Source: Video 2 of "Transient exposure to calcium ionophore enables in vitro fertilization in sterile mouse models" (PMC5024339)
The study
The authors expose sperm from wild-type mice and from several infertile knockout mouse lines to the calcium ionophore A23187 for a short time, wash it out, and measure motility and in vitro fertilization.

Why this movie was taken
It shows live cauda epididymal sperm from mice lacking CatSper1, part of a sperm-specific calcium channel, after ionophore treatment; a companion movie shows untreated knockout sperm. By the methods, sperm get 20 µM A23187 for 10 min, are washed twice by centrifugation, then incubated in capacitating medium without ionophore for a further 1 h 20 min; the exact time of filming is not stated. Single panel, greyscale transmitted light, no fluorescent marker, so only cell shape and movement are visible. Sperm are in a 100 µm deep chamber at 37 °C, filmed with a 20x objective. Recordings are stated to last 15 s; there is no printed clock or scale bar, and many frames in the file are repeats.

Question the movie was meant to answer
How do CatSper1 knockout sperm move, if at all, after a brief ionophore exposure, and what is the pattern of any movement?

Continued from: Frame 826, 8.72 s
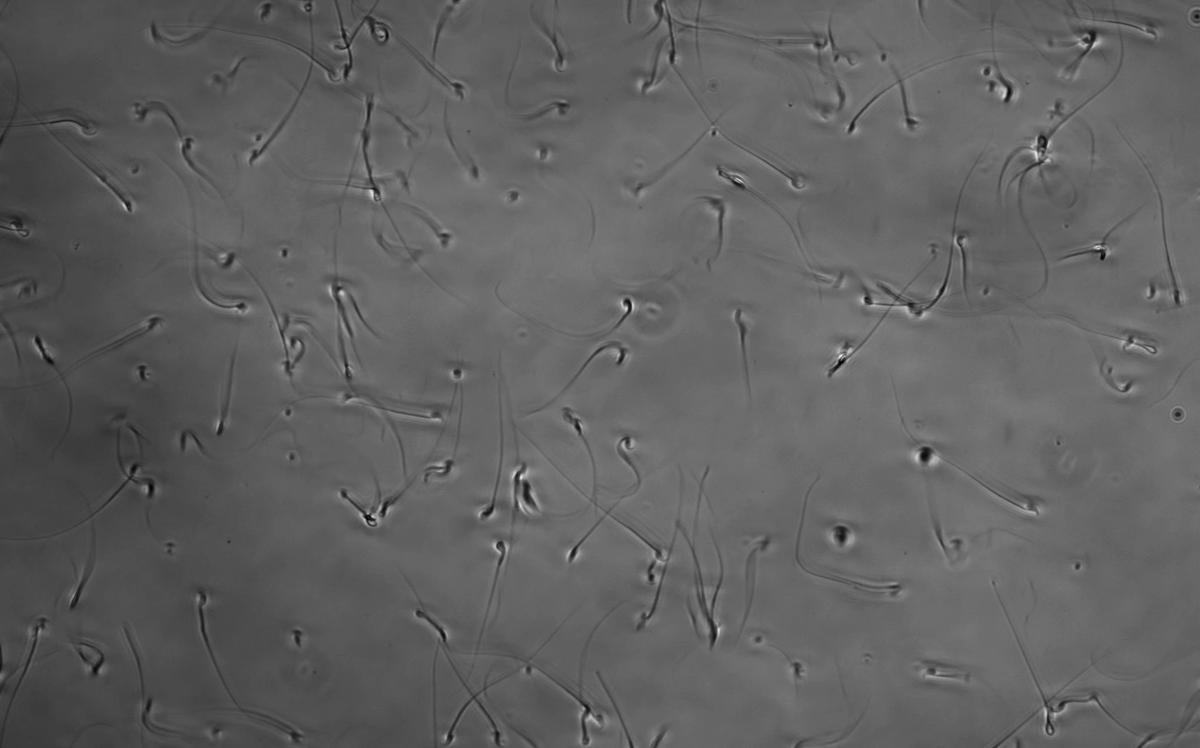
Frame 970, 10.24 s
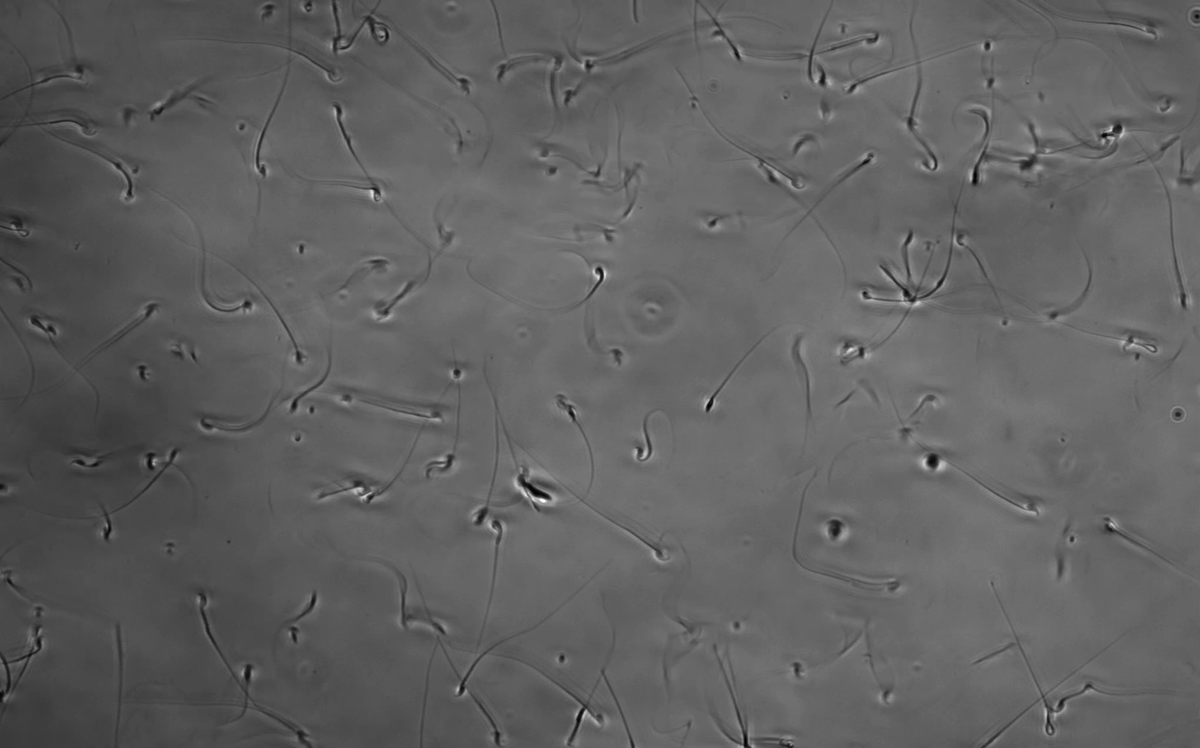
The motile CatSper1-null sperm remain vigorous beyond 10 s, so the dyneins of these channel-deficient tails still generate large bends. Right of centre, two free neighbours cross and then part: by 9.96 s one has a nearly straight tail and edges onward, while the other throws its tail into a deep C at 10.05 s, is bent differently a tenth of a second later, and shows nearly the same C again by 10.21 s with little progress. A C rebuilt on the same side fits an asymmetric, hyperactivation-like beat, but the views are too sparse to count beats.

Beside them, sperm joined near their heads keep bending and fanning from an almost fixed hub, so some active cells spend their force on attachments rather than travel.

The straight-tailed sperm below centre keeps sliding tail-first, by about a whole tail length in 1.5 s, with no clear wave of its own. It is probably being towed, although its faint distal tail could be beating unseen. The long-tailed quiescent sperm near the centre shifts by roughly a fifth of its length, mostly after 9.6 s as a beating sperm works against it, and its arc hardly changes. The response is still mixed.

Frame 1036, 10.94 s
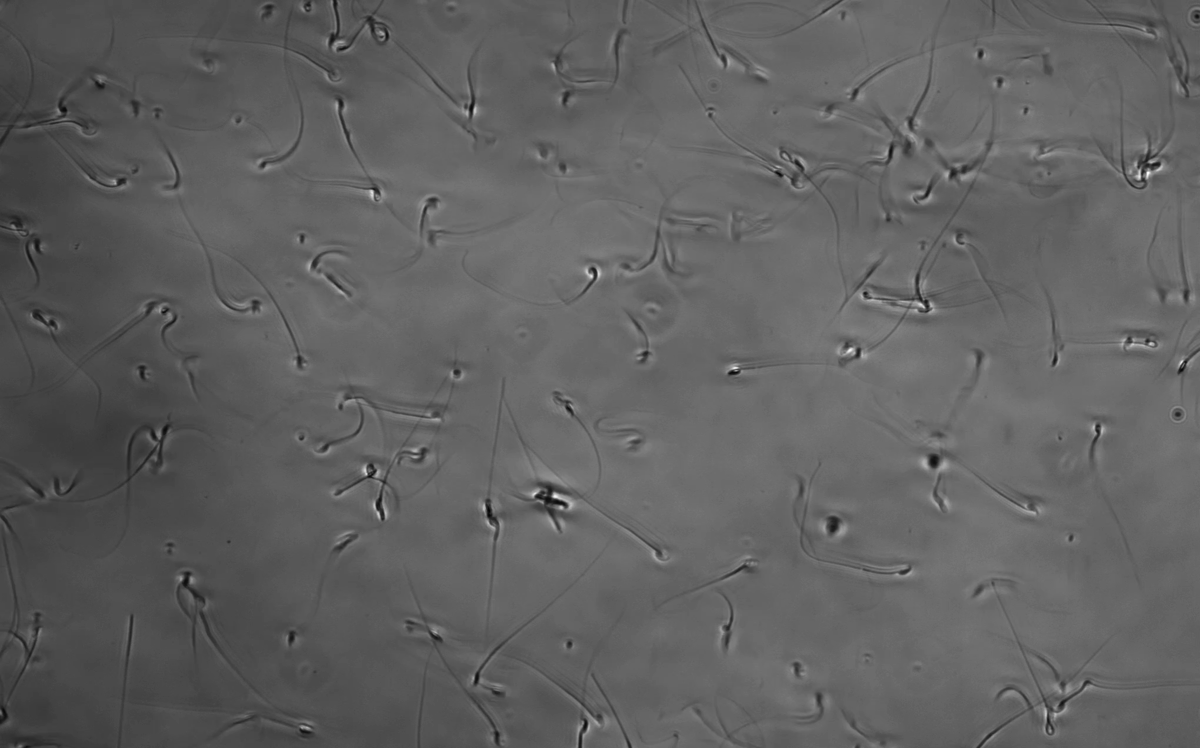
The motile CatSper1-null sperm are still beating hard, and one cell near the centre shows how a large bend can be maintained without travel. Its tail holds an S shape with a tight hook behind the head for about 0.35 s, opens into a C, then folds back on itself while the head gains almost no ground. Dyneins must be re-forming the bend, which resembles hyperactivation, though the head may be held by the glass.

Above and to its right, a nearly straight flagellum, probably one cell, takes on an S shape within about 0.25 s, so a straight tail is not necessarily an arrested one.

The straight-tailed cell between them turns by roughly 40°, mostly while a swimmer crosses near its tail tip. Its gentle curve changes little and shows no clear travelling wave, so it was probably swept round passively. The curved quiescent cell nearby remains unmoved, so the response stays mixed.

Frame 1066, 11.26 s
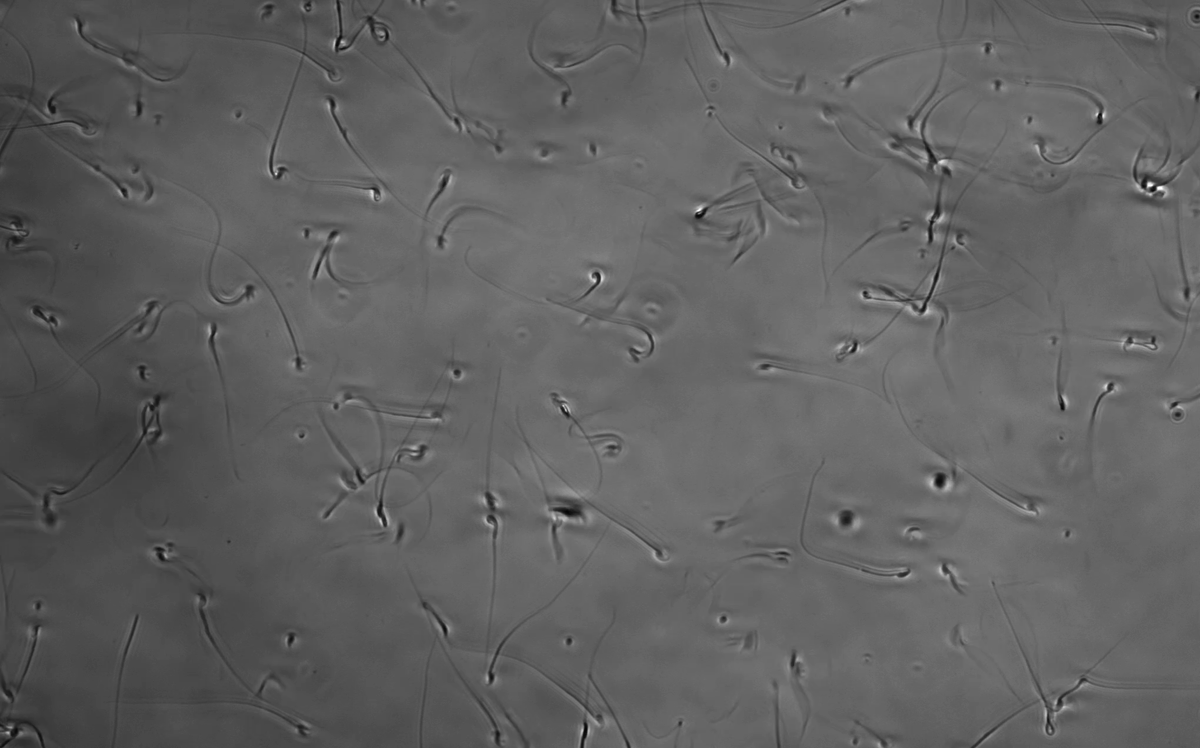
The motile CatSper1-null sperm still throw deep bends quickly, and two neighbours near the centre separate making a hook from merely having one. One, probably the same cell throughout, has a gently curved, partly out-of-focus tail that folds into a sharp hook behind the head within about 0.1 s while the head barely advances, so its dyneins have actively built a large bend with little thrust. The long-tailed quiescent sperm just beside it, whose head end is itself sharply hooked, keeps its shape and place, so hook shape alone is no evidence of a vigorous beat.

Above and to the right, a sperm's flagellum sweeps a wide fan from its head, again resembling hyperactivation.

The nearly straight-tailed cell below is still sliding tail-first, by roughly a fifth of its visible length, mostly after 11.15 s. A neighbour's flagellum, or the flow it creates, is probably dragging this cell backward.

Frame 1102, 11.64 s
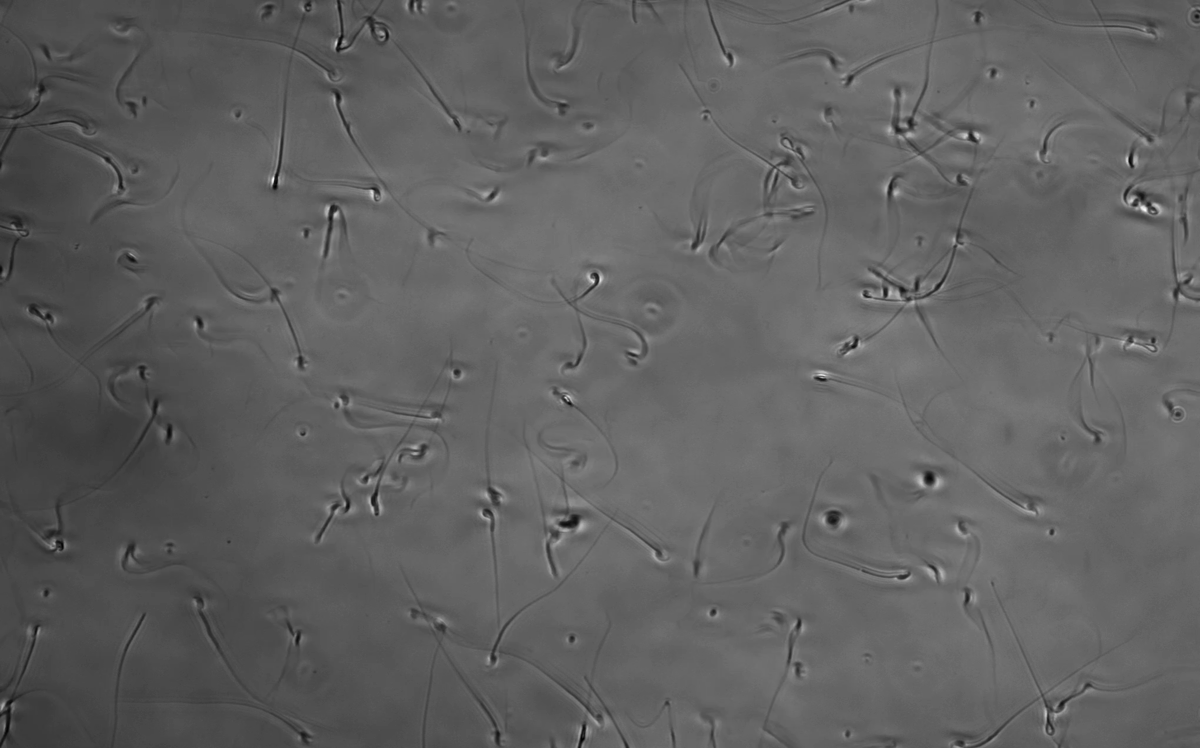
The motile CatSper1-null sperm can undo and rebuild a deep bend, so the hook is not a locked shape. Near the centre, the cell that had folded sharply behind its head opens by 11.38 s, its tail swinging toward the hooked head end of the long-tailed quiescent sperm. By 11.64 s it has re-formed nearly the same hook, with its head almost unmoved. Its dyneins must be switching back and forth, and the head is probably held by the glass. Intermediate beats could be missed, so this is not a beat period.

The straight-tailed cell to its right keeps sliding tail-first, by roughly a third of its visible length, fairly steadily and with no clear wave of its own. Nearby particles drift slightly the opposite way, so general flow is unlikely; a motile neighbour tangled with its tail could be towing it, though none is clearly seen doing so.

Above them, overlapping sperm still sweep wide fans, while the L-shaped cell below stays almost unmoved, so the response remains mixed.

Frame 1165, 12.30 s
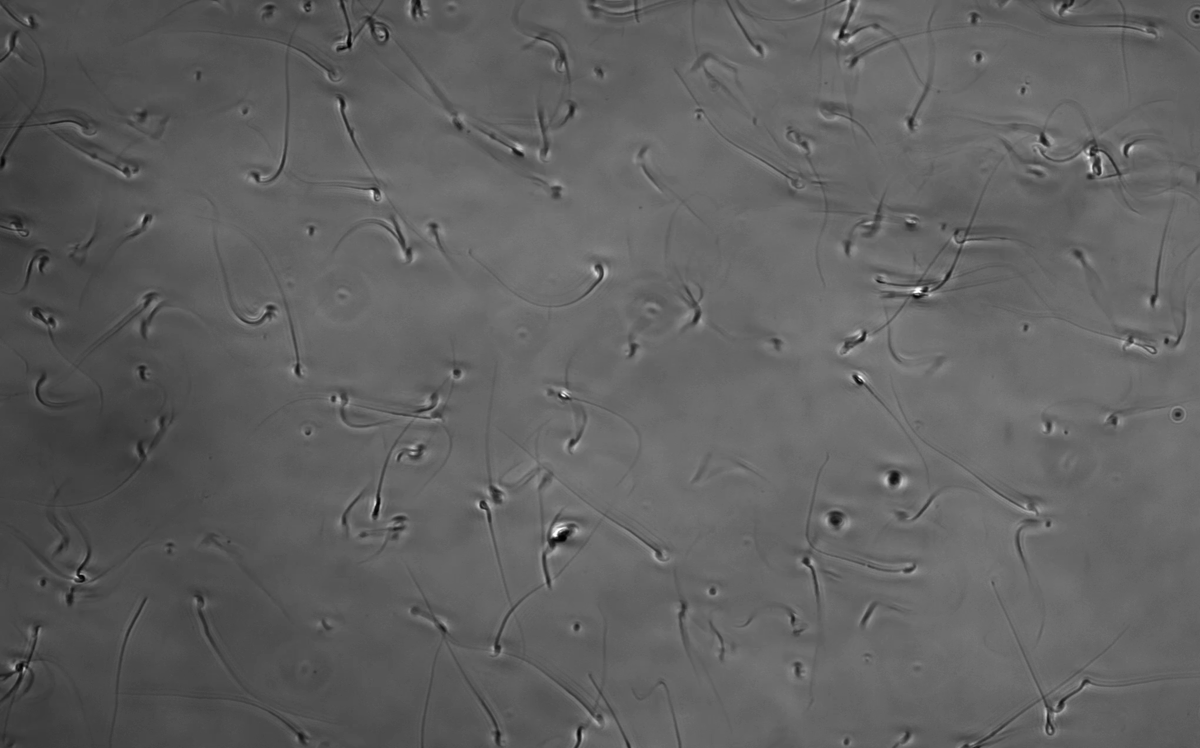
The motile CatSper1-null sperm remain vigorous, but one flagellum now bends at a much slower apparent pace, so the response may be graded rather than on or off. In the upper left, a nearly straight-tailed cell develops a curve behind its head from about 12.0 s and deepens it step by step into a J by 12.30 s. Its dyneins probably act slowly or weakly, although a push from a neighbour or missed faster beats could give the same sequence.

Toward the upper right, by contrast, probably one free swimmer gains roughly half a tail length head-first while its tail alternates between nearly straight and widely fanned. The sperm joined at a hub nearby keep beating without travelling.

The straight-tailed cell still slides tail-first while nearby debris drifts the opposite way, and now also turns by about 30°, which fits passive towing. The L-shaped cell stays put as a beating sperm crosses it.

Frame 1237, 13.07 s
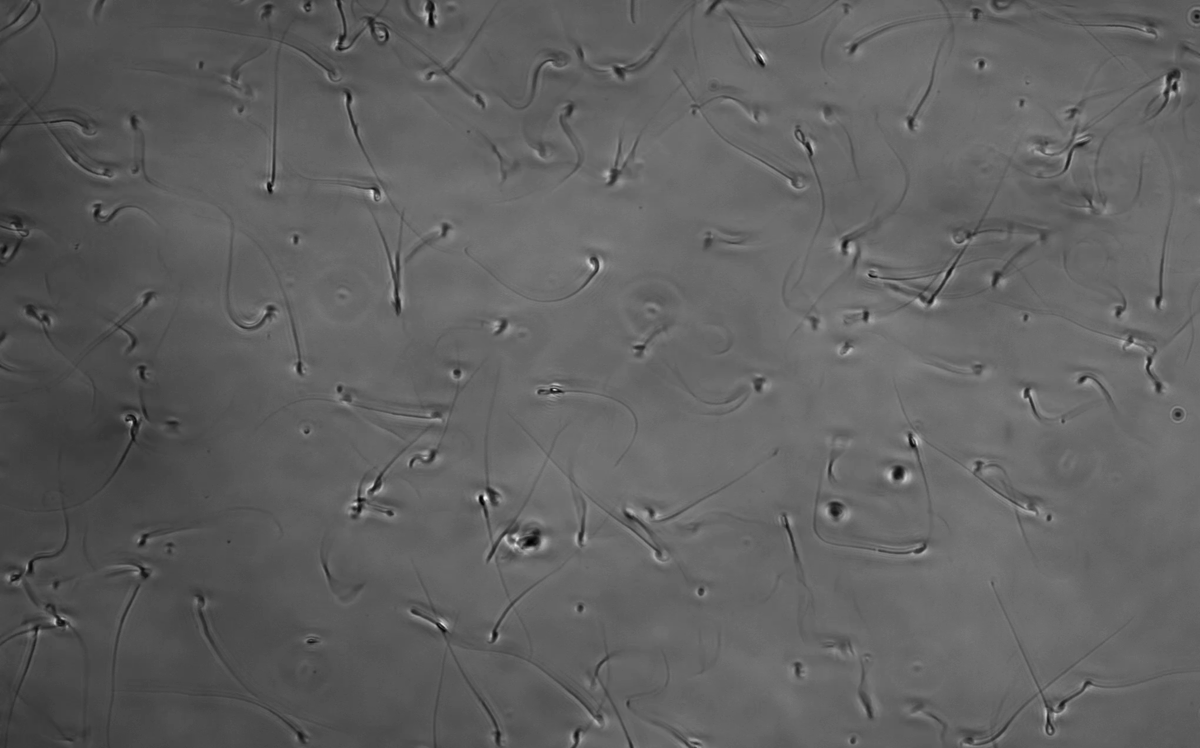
The motile CatSper1-null sperm can still drive extreme bends, and one held cell near the centre shows the deepest yet. With its head almost fixed, its flagellum goes from a raised arch to an S with a hook, curls nearly into a loop by 12.94 s, and has opened by 13.07 s. Its dyneins can therefore build and release a very large bend within a few tenths of a second. Beside it, probably one free swimmer advances roughly half a tail length before throwing its tail into a C, so thrust and deep bending remain combined.

The upper-left J-shaped cell straightens by about 12.43 s as its head swings aside, then bows the opposite way near 12.65 s before nearly straightening by 13.07 s. Bends of opposite sign in turn point to a slow or weak beat of its own rather than a single push from a neighbour.

The straight-tailed cell keeps sliding tail-first, by almost half its length, while turning. The L-shaped cell shifts slightly as beating sperm cross it but keeps its shape, suggesting a passive push.

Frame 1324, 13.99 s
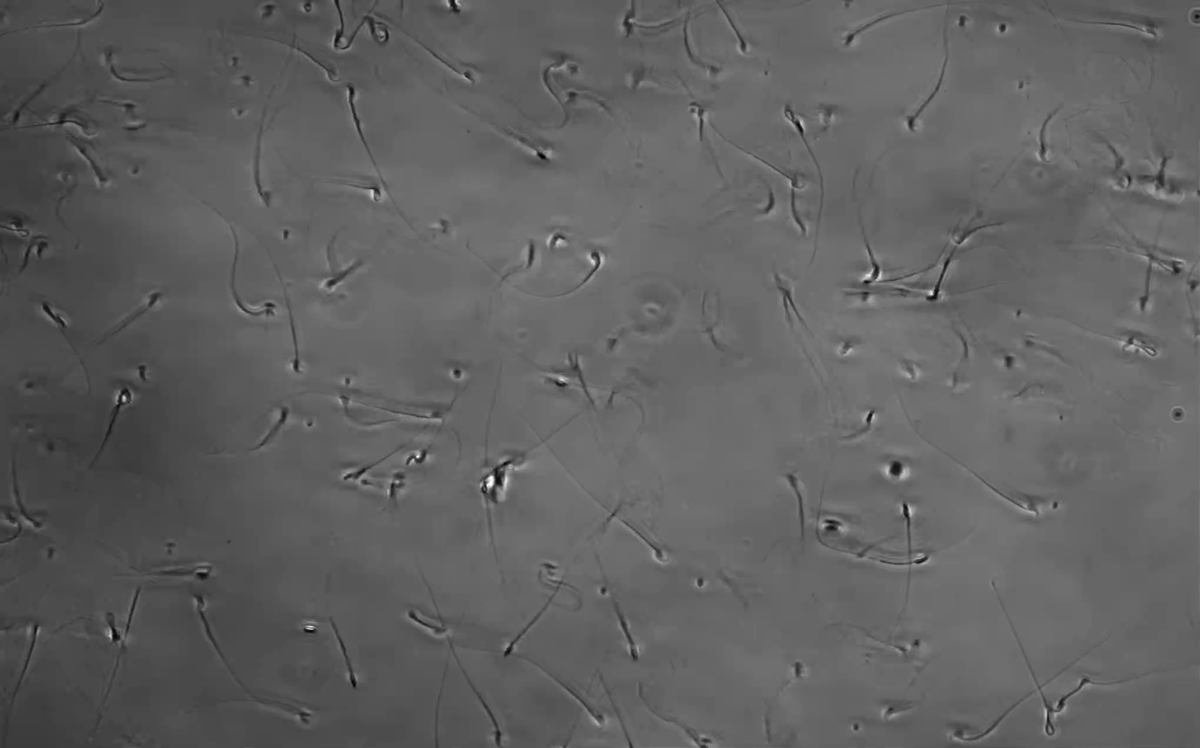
The motile CatSper1-null sperm still beat vigorously near 14 s, and two free swimmers show that their large bends can yield sustained progress. Right of centre, probably one cell covers roughly two-thirds of a tail length while turning gradually through roughly a right angle. Its flagellum goes from bowed to S-shaped, then fans and straightens, so the bends continue as it travels. A modest left–right bias in dynein force could curve its path this way, although beats are missed between views.

Below centre, another swimmer gains about half a tail length head-first, probably one cell from about 13.4 s, and reaches a quiescent curved sperm. That cell keeps its arc until the contact, then its head region shifts slightly, consistent with a push.

Between them, a sperm with an almost fixed head swings its tail into arcs of opposite curvature, so it is held but active. The hooked sperm with the long arced tail stays put beside a vigorous neighbour, so the response remains mixed.

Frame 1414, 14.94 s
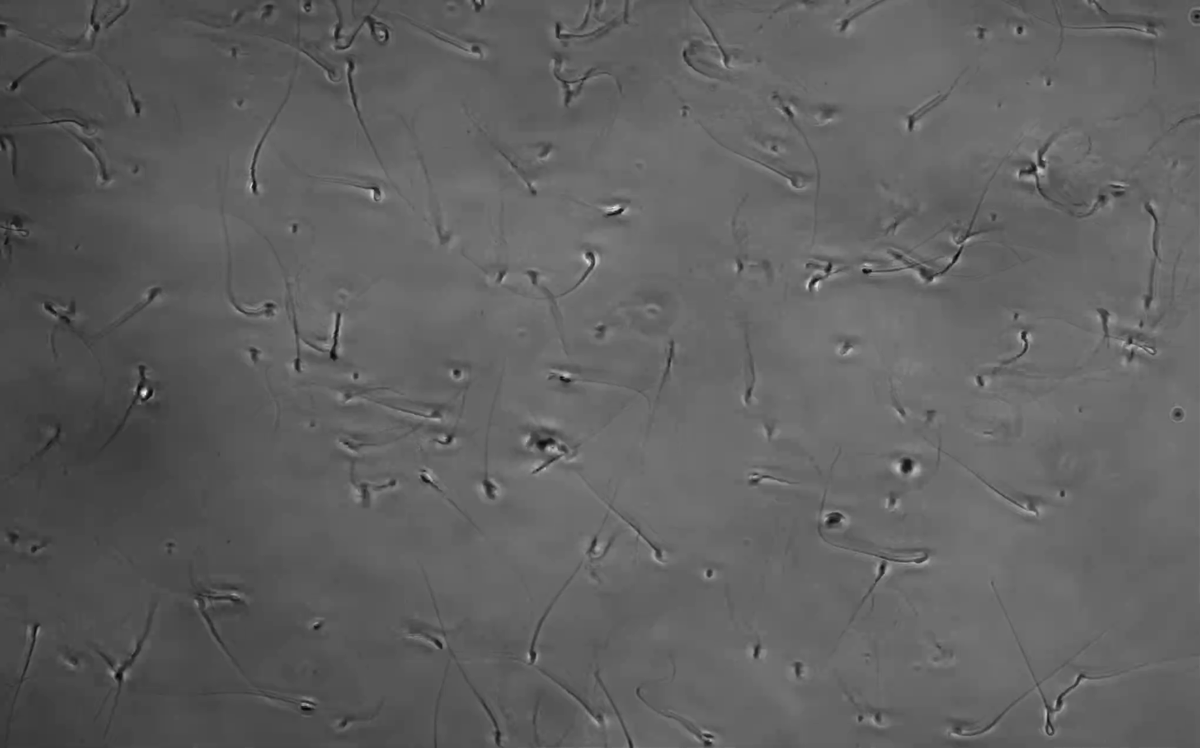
The motile CatSper1-null sperm are still bending and travelling as the recording ends, so vigorous motility lasts through these 15 s without calcium entry through CatSper. Near the centre, probably one cell has a straight tail at 14.46 s, bends into a J behind its head by 14.62 s, is straight again near 14.7 s, makes a similar J on the same side by 14.78 s and straightens once more, while gaining little ground. A hook rebuilt on one side within about 0.2 s is what an asymmetric, hyperactivation-like beat would give.

To its left, another sperm advances head-first by roughly half a tail length with a nearly straight tail, then almost stops at about 14.6 s on reaching the long-tailed quiescent sperm. That obstacle probably stalled it rather than a failure of its motor. The quiescent sperm and the L-shaped cell stay put, so the response remains mixed to the end. In the companion movie of untreated knockout sperm, most cells drift passively and only a minority swim or beat in place, so the ionophore pulse is the likely cause of this vigour, although each condition is a single field.

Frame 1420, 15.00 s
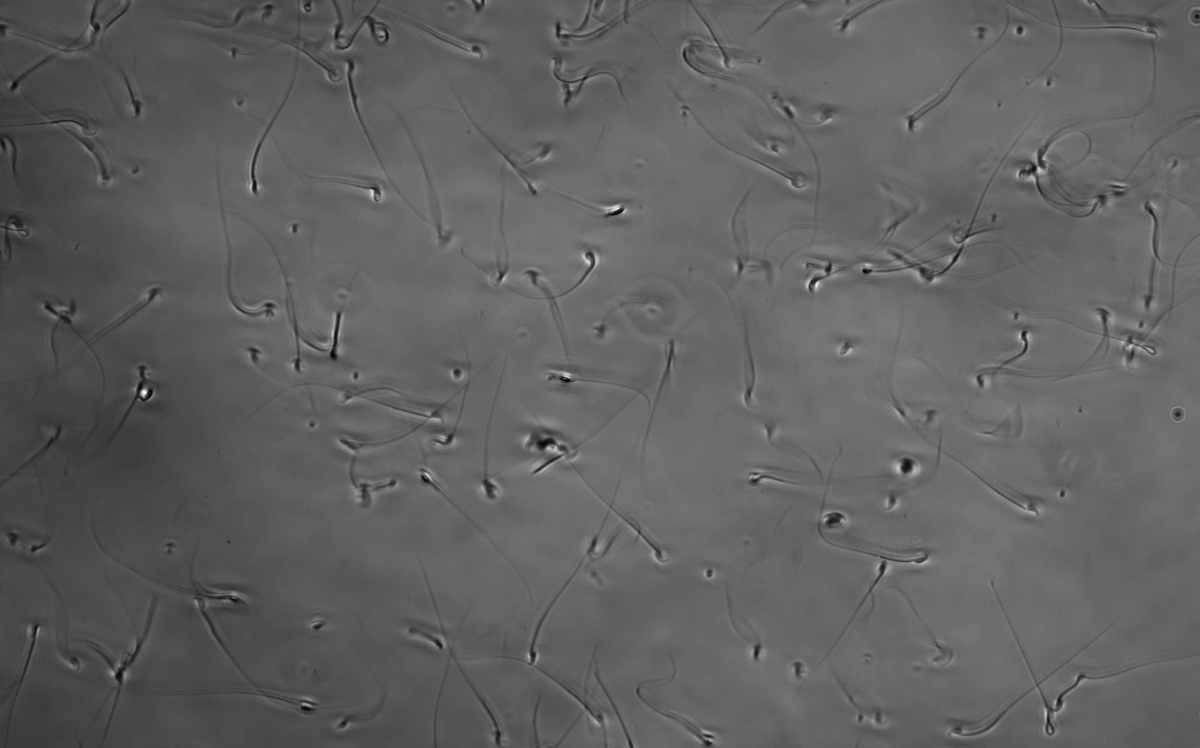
The CatSper1-null sperm show no resolvable movement in this last 0.06 s: heads and midpieces keep their positions, and even cells that were swimming vigorously do not advance. This is most likely one moment repeated in the file rather than an arrest of the whole population, because dyneins in so many separate cells would not stop together.

The thin distal flagella are simply rendered more clearly as compression clears, so their appearance is not new bending. They do show that several sperm right of centre that looked short-tailed carry long, curved principal pieces, and that some tails are doubled or fanned within a single exposure, as expected of a beating flagellum. This weakens my earlier readings of short or nearly straight tails as wholly out of focus or unbent, since compression may have hidden their distal bends. The earlier evidence for sustained, mixed motility stands, but this interval adds nothing about beat rate or calcium.

